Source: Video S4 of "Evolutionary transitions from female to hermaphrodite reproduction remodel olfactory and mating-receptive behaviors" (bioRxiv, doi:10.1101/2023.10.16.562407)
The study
The authors compare mating-related behaviors of females and self-fertilizing hermaphrodites in closely related Caenorhabditis nematodes, and test how partner, age, mating history and genes affect them.

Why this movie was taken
It is a representative group assay in the male/female species C. nigoni. Twenty wild-type females (strain JU1325; normally 1-day virgin adults, about 1 mm long) were placed on a small E. coli OP50 food lawn on an uncovered agar plate at least 30 minutes beforehand. One C. nigoni roller male was added at t=0. Roller is a CRISPR-made rol-6 mutation that makes the animal move in a tight circle. Males are smaller, about 0.8 mm. The view is through a stereomicroscope with a phone camera; there is no fluorescent marker. Single panel; no clock, scale bar or labels are visible in the two frames checked. Recorded for 5 minutes and played at 8x, so successive file frames are about 0.26 s apart in real time, with many repeated.

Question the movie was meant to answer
How do the females move and distribute over time after a single male is added, and does their position relative to the male change?

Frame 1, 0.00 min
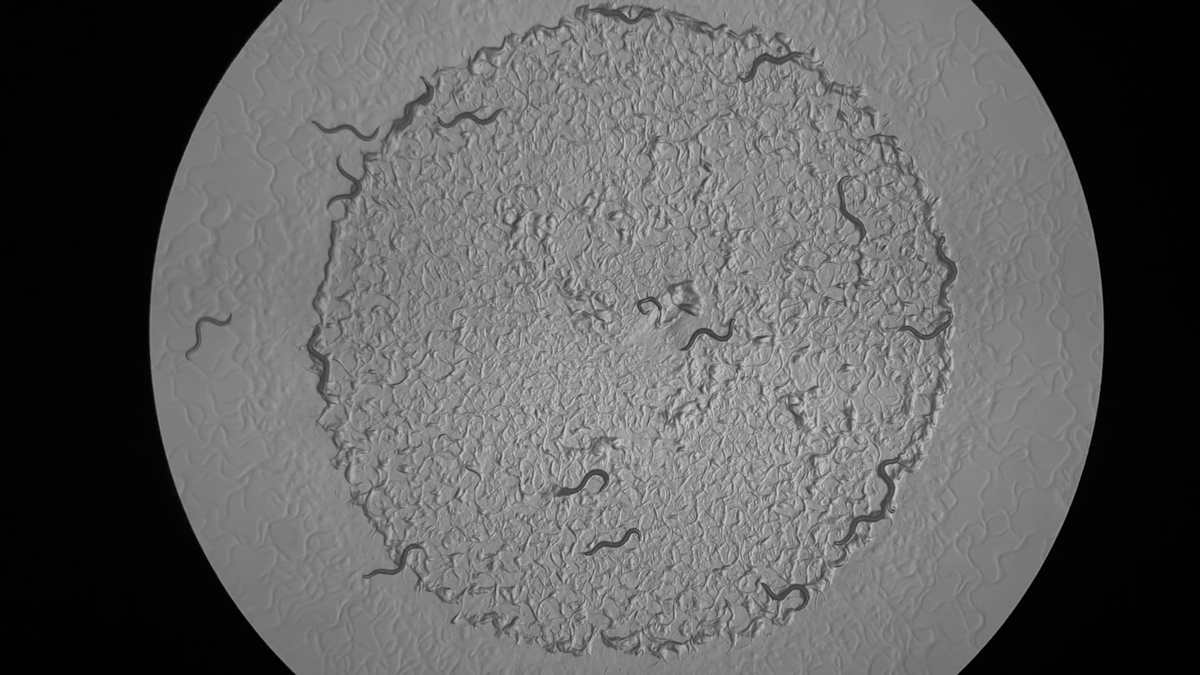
Twenty virgin C. nigoni females share a bacterial lawn with one newly added male, a mating system in which eggs go unfertilized without a partner. In Caenorhabditis generally, mate finding is largely chemical. Females release volatile cues that draw males, and a male then scans a partner's body with sensory neurons in his tail until he finds the vulva. This assay turns the question around: do females also move toward a male? The rol-6 mutation alters a cuticle collagen and twists the body, so the male circles in place. If animals gather around him, the females must have done most of the travelling.

At the start, the females are dispersed. Many lie along the lawn's rim and a few are outside it, while dense tracks across the bacteria show they have already roamed widely. Wild Caenorhabditis often favour this border, probably because the thicker bacteria there offer food and lower oxygen. The small, thin, tightly curled animal near the lawn's center is probably the roller male, beside a patch of disturbed lawn that may mark where he was set down. One larger female lies within about a body length of him, but they are not touching, and one frame cannot tell approach from chance.

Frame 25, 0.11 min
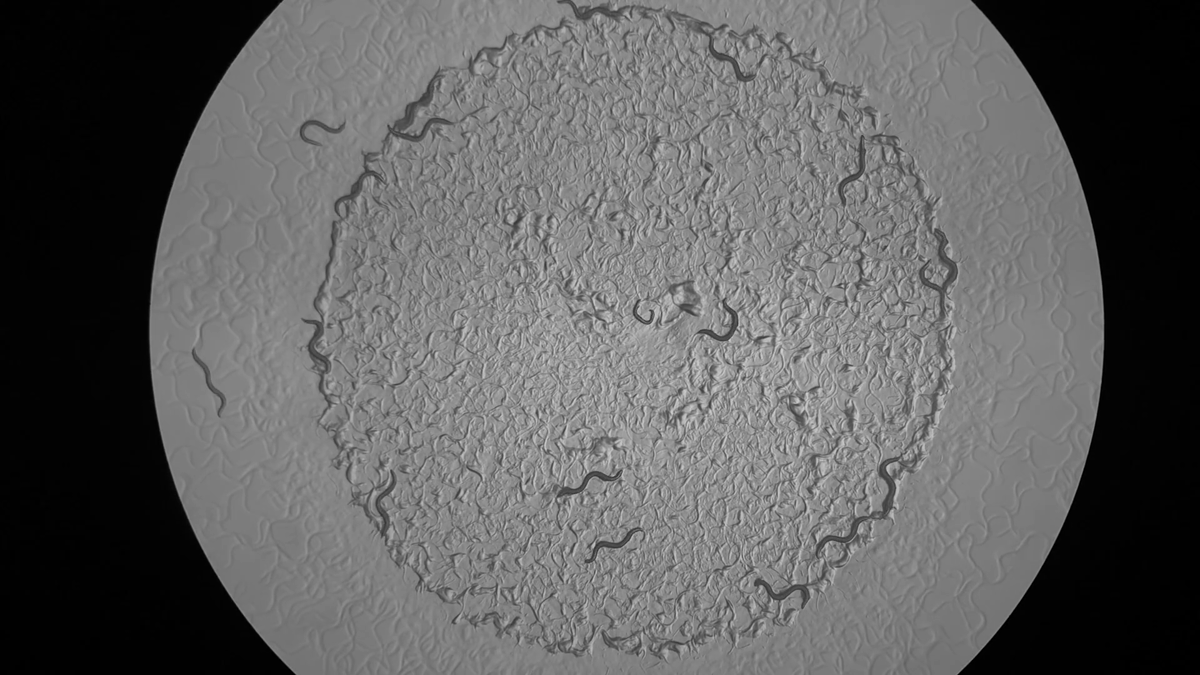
The females keep roaming locally, with no sign yet of gathering around the male. Over these few seconds, the small curled animal changes orientation while hardly leaving his spot, as expected of a body twisted by *rol-6*; this strengthens his identification as the roller. The nearest female extends away from him, backs up slightly, then bends one end deeply toward the disturbed patch. She may be starting a turn, but she makes no contact and her net movement is small.

Elsewhere, the lawn edge seems to shape movement more than the male does. One female pushes partly off the bacteria and then draws back, another that was straddling the rim aligns along it, and a third joins a neighbour at the border. In C. elegans, sensory cues at the food boundary trigger such reversals, and similar circuits probably act here. The two females off the food remain outside, one bending into a turn. A response to the male's cues could need more time or closer range.

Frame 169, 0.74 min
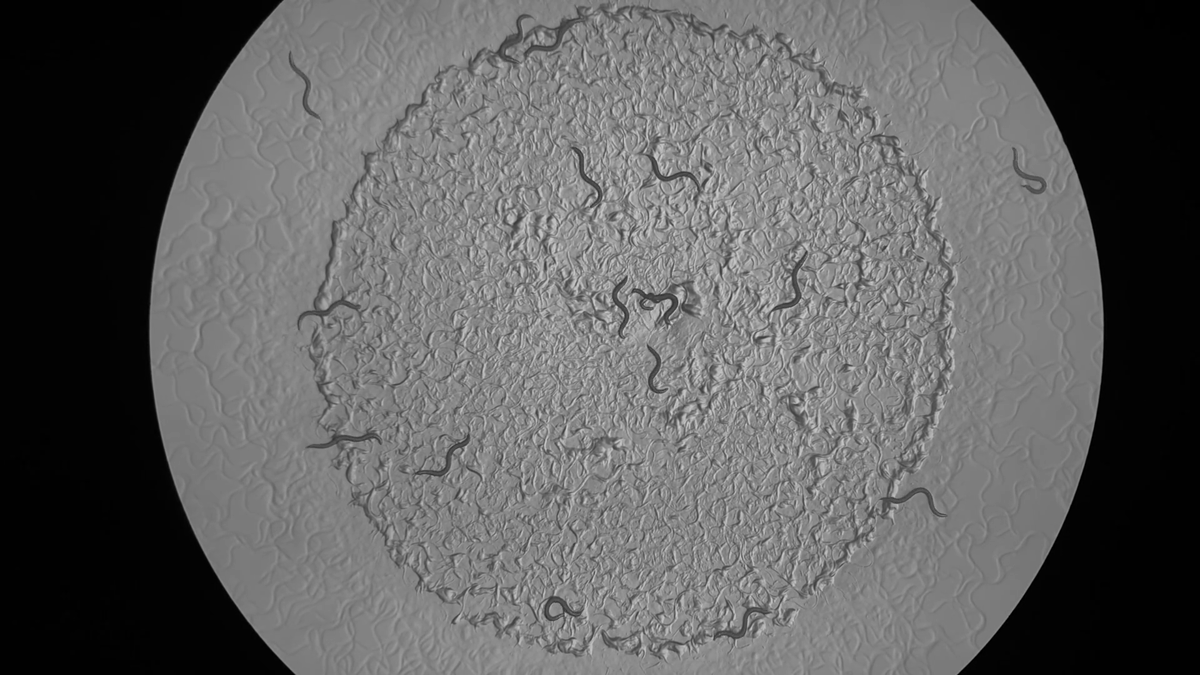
Females are now reaching the male, and because he stays beside the disturbed patch, they are doing the travelling. The nearest female completed the turn suspected earlier, rounded the patch and touched him by about 0.32 min. She then lay curved along his coiled body. A second female approached across the lawn and reached the pair by about 0.53 min, and at 0.63 min females were tangled around him. One now remains in contact, with two others within about a body length.

The prolonged contact probably includes the male pressing his tail along a partner to search for the vulva, but spicule insertion and sperm transfer cannot be resolved here.

Several other females have left the rim for the lawn interior, and the border near the male's side has largely emptied. This fits attraction to a male-derived cue, perhaps volatile. However, some females moved outward off the food instead, so greater roaming plus retention after chance contact remains possible.

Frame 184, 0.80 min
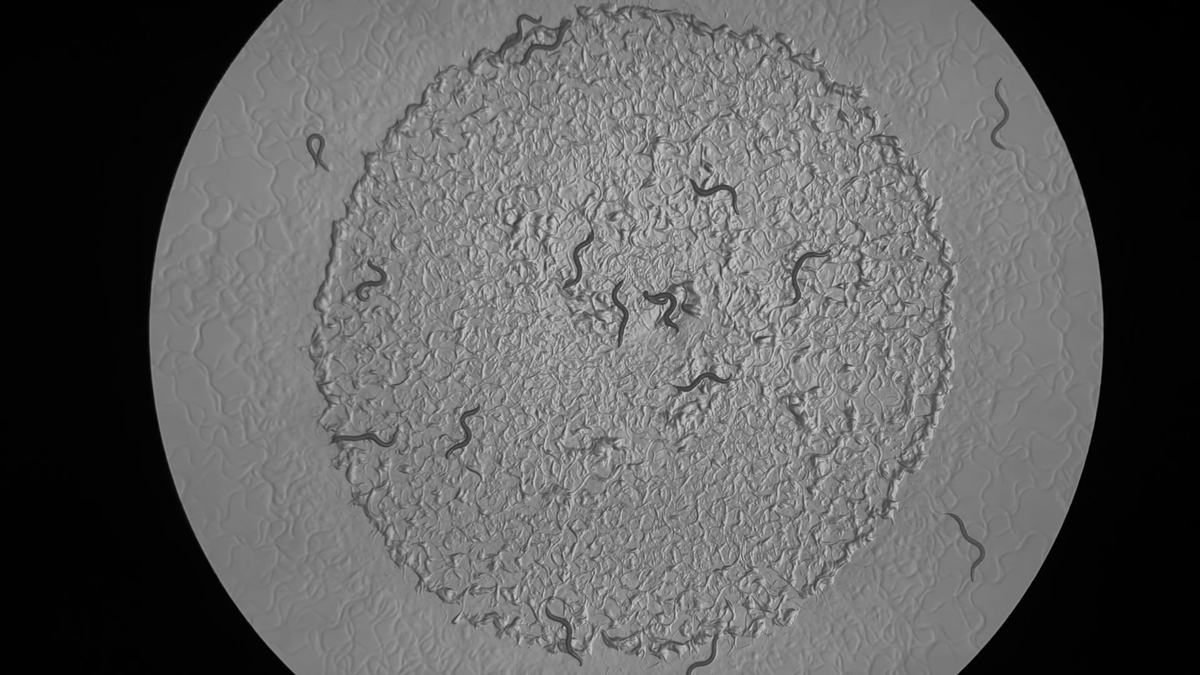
The male and his partner stay pressed together while other females come and go around them. The female in contact shifts lengthwise only slightly, and the male's coil tightens along one end of her body. This fits his tail sliding in a search for the vulva, or the rolling posture simply wrapping around her; insertion still cannot be resolved. A second female lingers beside the pair, bending with little net travel.

A third female crosses the lawn interior by about a body length and nears this lingering female, while the one that had been close on the opposite side turns and heads off. Proximity therefore doesn't guarantee retention.

Farther away, traffic is mixed: two females straddling the rim enter the lawn, one outside it bends into a tight, omega-like turn, but three others move outward, one clearing the food completely. If a male cue is acting, it is probably biasing turns and runs rather than steering every female directly.

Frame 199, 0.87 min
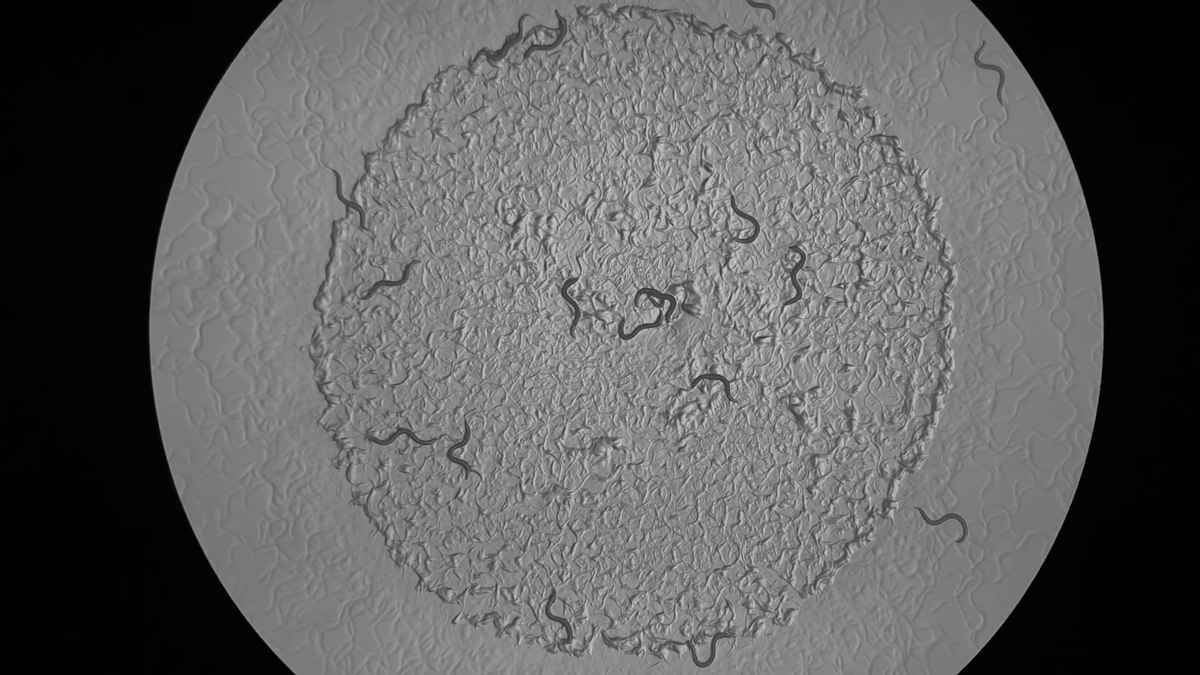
A second female now commits to the male. The one lingering beside the pair bends her leading end sharply toward them, follows it around, and touches them within about four seconds. The male's coil hardly leaves its spot, so she closes the gap. Her hesitation followed by a directed turn suggests that a short-range cue, chemical or tactile, helps steer females that are already close. The first female and the male remain joined, although the coil at one end of her body loosens into a wider loop. He may be shifting along her or the newcomer may be disturbing them; spicule insertion remains unresolved.

The attraction is still uneven: the female on the far side of the newcomer slides past without turning in, while another bends back toward the male. Farther out, inward travel predominates. The female in the omega-like turn completes it and re-enters the lawn, and another outside approaches its edge. Food could explain these returns as well as a male cue.

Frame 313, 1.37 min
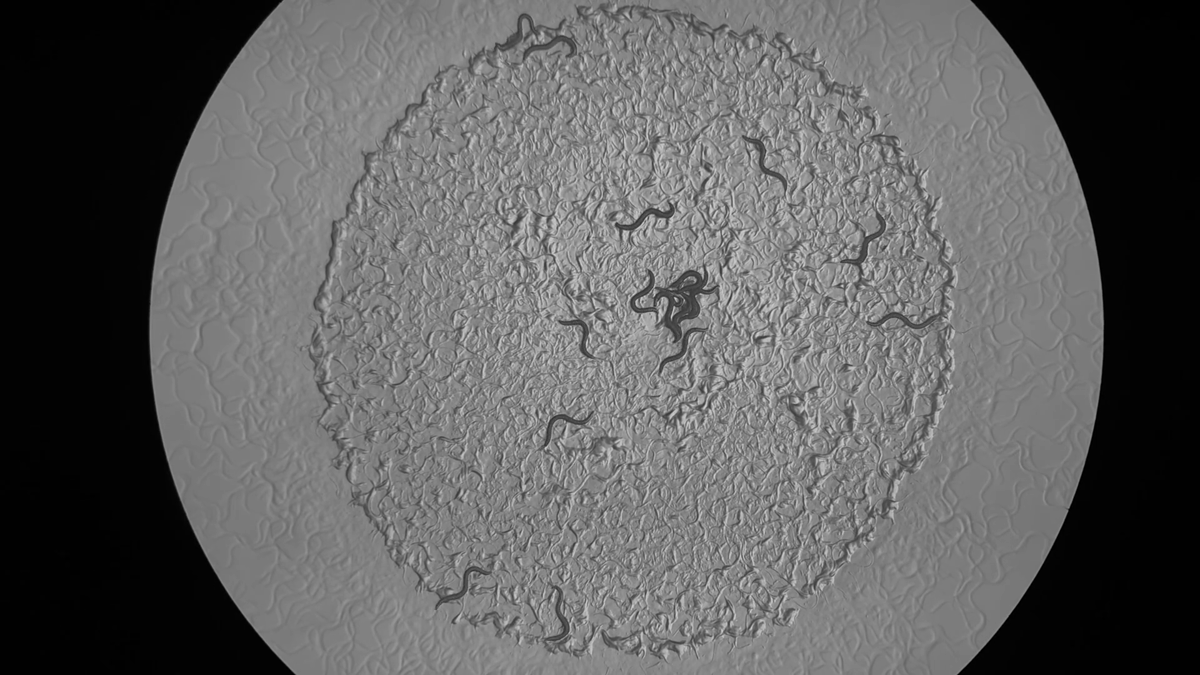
The females have turned the male's spot into a cluster: he and one or two partners become a knot of roughly five or more females, and arrivals outpace departures. One female reaches him from above by 1.04 min as another arrives across the lawn from the side; the mass then thickens, while one more female now lies close beneath it. It stays beside the disturbed patch, so incoming females still cover the distance. Their arrival from several sides supports a cue centered there, probably from the male, combined with retention on contact. Once assembled, the females might also attract one another, although the pair overlapping at the rim has not drawn a crowd.

The response remains incomplete. Some females roam within one to three body lengths without joining, a few stay near the lower rim, and one off the food seems to leave view while another enters the lawn. Inside the knot the male can no longer be identified, so it is unclear which female, if any, he is mating with.

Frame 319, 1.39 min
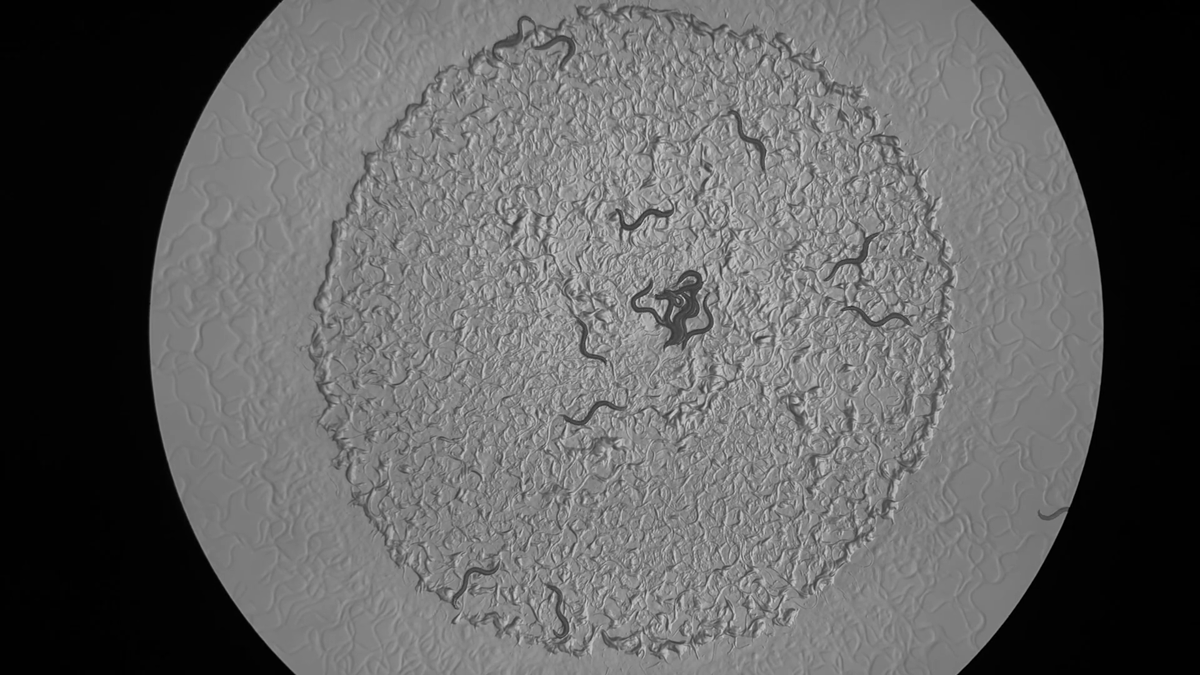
The knot gains another member as the female lying just beneath it slides forward along its flank. Within about a second her leading half curves up against the clustered bodies while her rear swings in against its lower end. She follows its contour instead of passing by, so touch or a short-range cue probably guides this last step. A body end that projected from that side is drawn in, and the knot tightens without leaving the disturbed patch.

Farther out, most visible runs have an inward component. Two females near the closest stretch of rim advance toward the knot, one below it crosses in its direction, and two at the lower border edge onto the lawn. An animal also enters view across bare agar, possibly the one that left earlier. Shared headings from different sides fit a longer-range cue, but one second is brief. Another female moves toward the far rim, and one above the knot merely bends, so the response remains uneven. Mating itself remains hidden.

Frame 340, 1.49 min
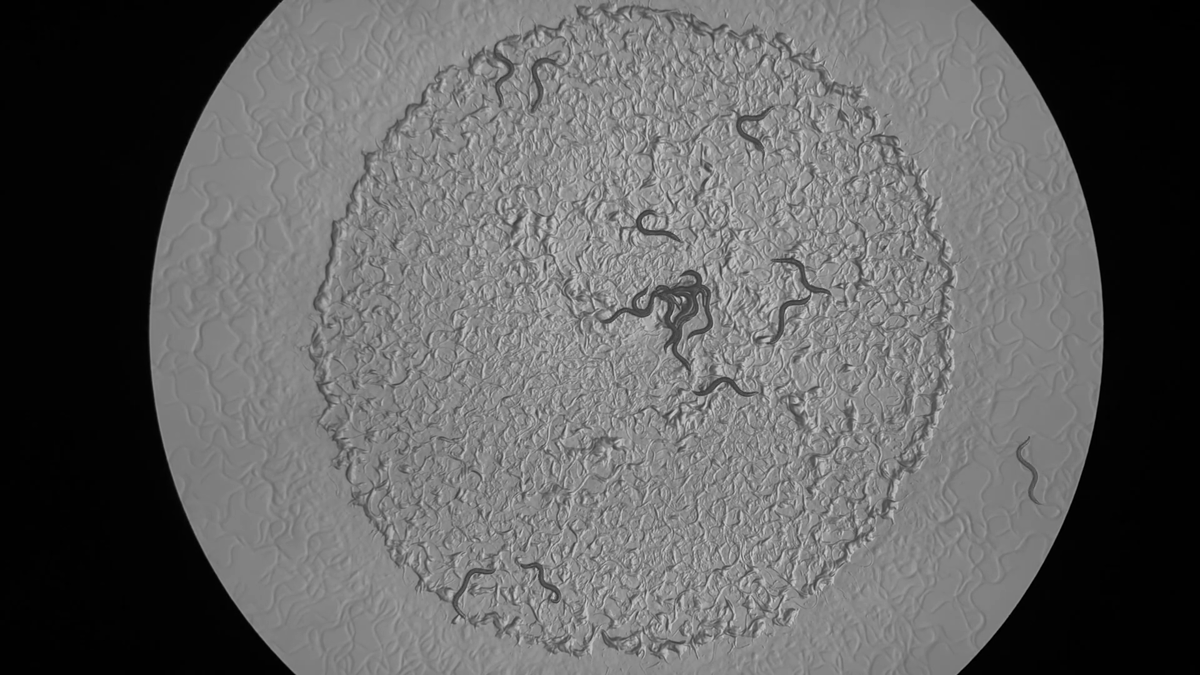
The cluster recruits another female. The one lying beside it bends about a right angle toward it, runs straight in and makes contact within roughly four seconds. This turn-then-run sequence fits a local cue reorienting her, perhaps from the male.

Contact between females, however, does not seem to hold them. The female crossing below, whose path looked inward earlier, meets a body end extending from the knot, then continues past; that end partly withdraws. Two females approaching from the near rim overlap and separate, and the pair at the far rim comes apart as both enter the lawn. These encounters weaken mutual female attraction as the main glue and favor a cue from the male, though he remains hidden.

Females at a distance are changing course: the one above the knot curls into a deep turn that brings one end toward it, another higher up bends sharply, and the female off food completes a tight turn but stays on bare agar. Such turns could be biased search or ordinary roaming.

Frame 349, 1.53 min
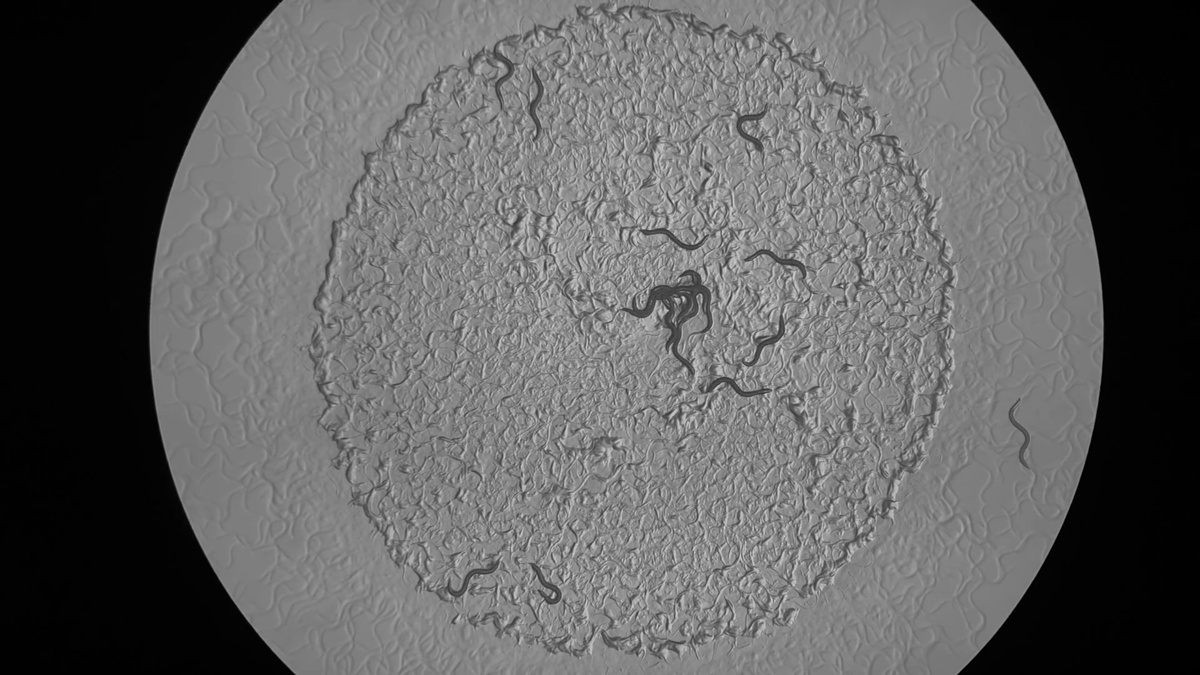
The newest female is working her way deeper into the knot. In about two seconds she feeds forward along the arch of bodies, drawing her trailing end in by roughly a quarter of her length, while the knot stays put and no occupant leaves. Continued advance after contact suggests that contact does not simply stop her; she is probably following touch or a concentrated male cue. About ten loose animals remain in view, so the knot could hold up to eleven, including the male, if none are outside the field.

The deep turn by the female above has not yet brought her in. She uncurls by running forward and skirts the knot at under a body length, her leading end finally bending away. The higher female stays bent without running. On the near-rim side, one female advances inward while her recent neighbour angles below the knot. The female beneath keeps leaving, and the one off food runs alongside the border. Being close raises the chance of joining but does not ensure it.

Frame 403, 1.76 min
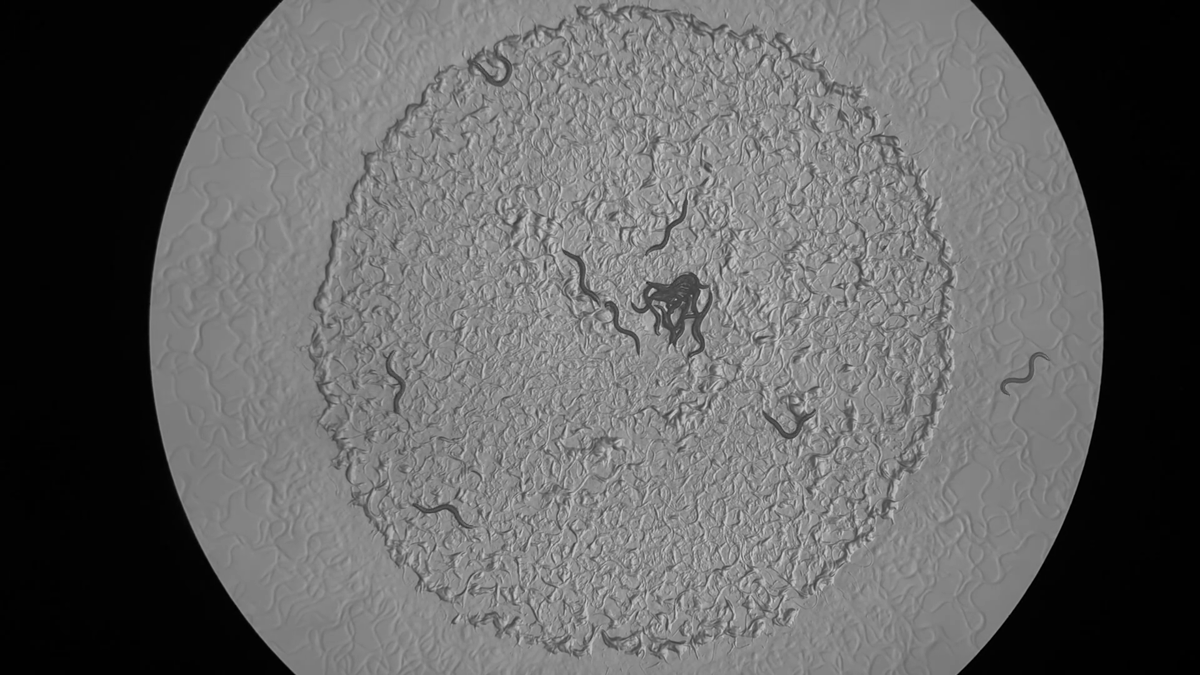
Recruitment speeds up: three females join the knot within about seven seconds while only one leaves, all without its moving from the disturbed patch. The female that had been skirting the top meets another coming the opposite way, and both turn down into the mass by about 1.64 min. A third, from the near-rim side, reaches its lower edge and feeds in headlong. These entries from different flanks fit a strong local cue, probably from the hidden male, though following one another could have helped the upper pair.

Retention is not absolute. A female slips out below at about 1.61 min, bends sharply and runs up beside the knot without re-entering. At longer range, a far-rim female covers about two body lengths inward, and the one bent above uncurls and runs toward the knot. The lower-rim pair instead runs along the lawn's margin for two body lengths or more; one comes slightly nearer the knot and the other keeps its distance, so the border still guides them more than any male cue does. Eight animals remain loose, so the knot could hold up to thirteen.

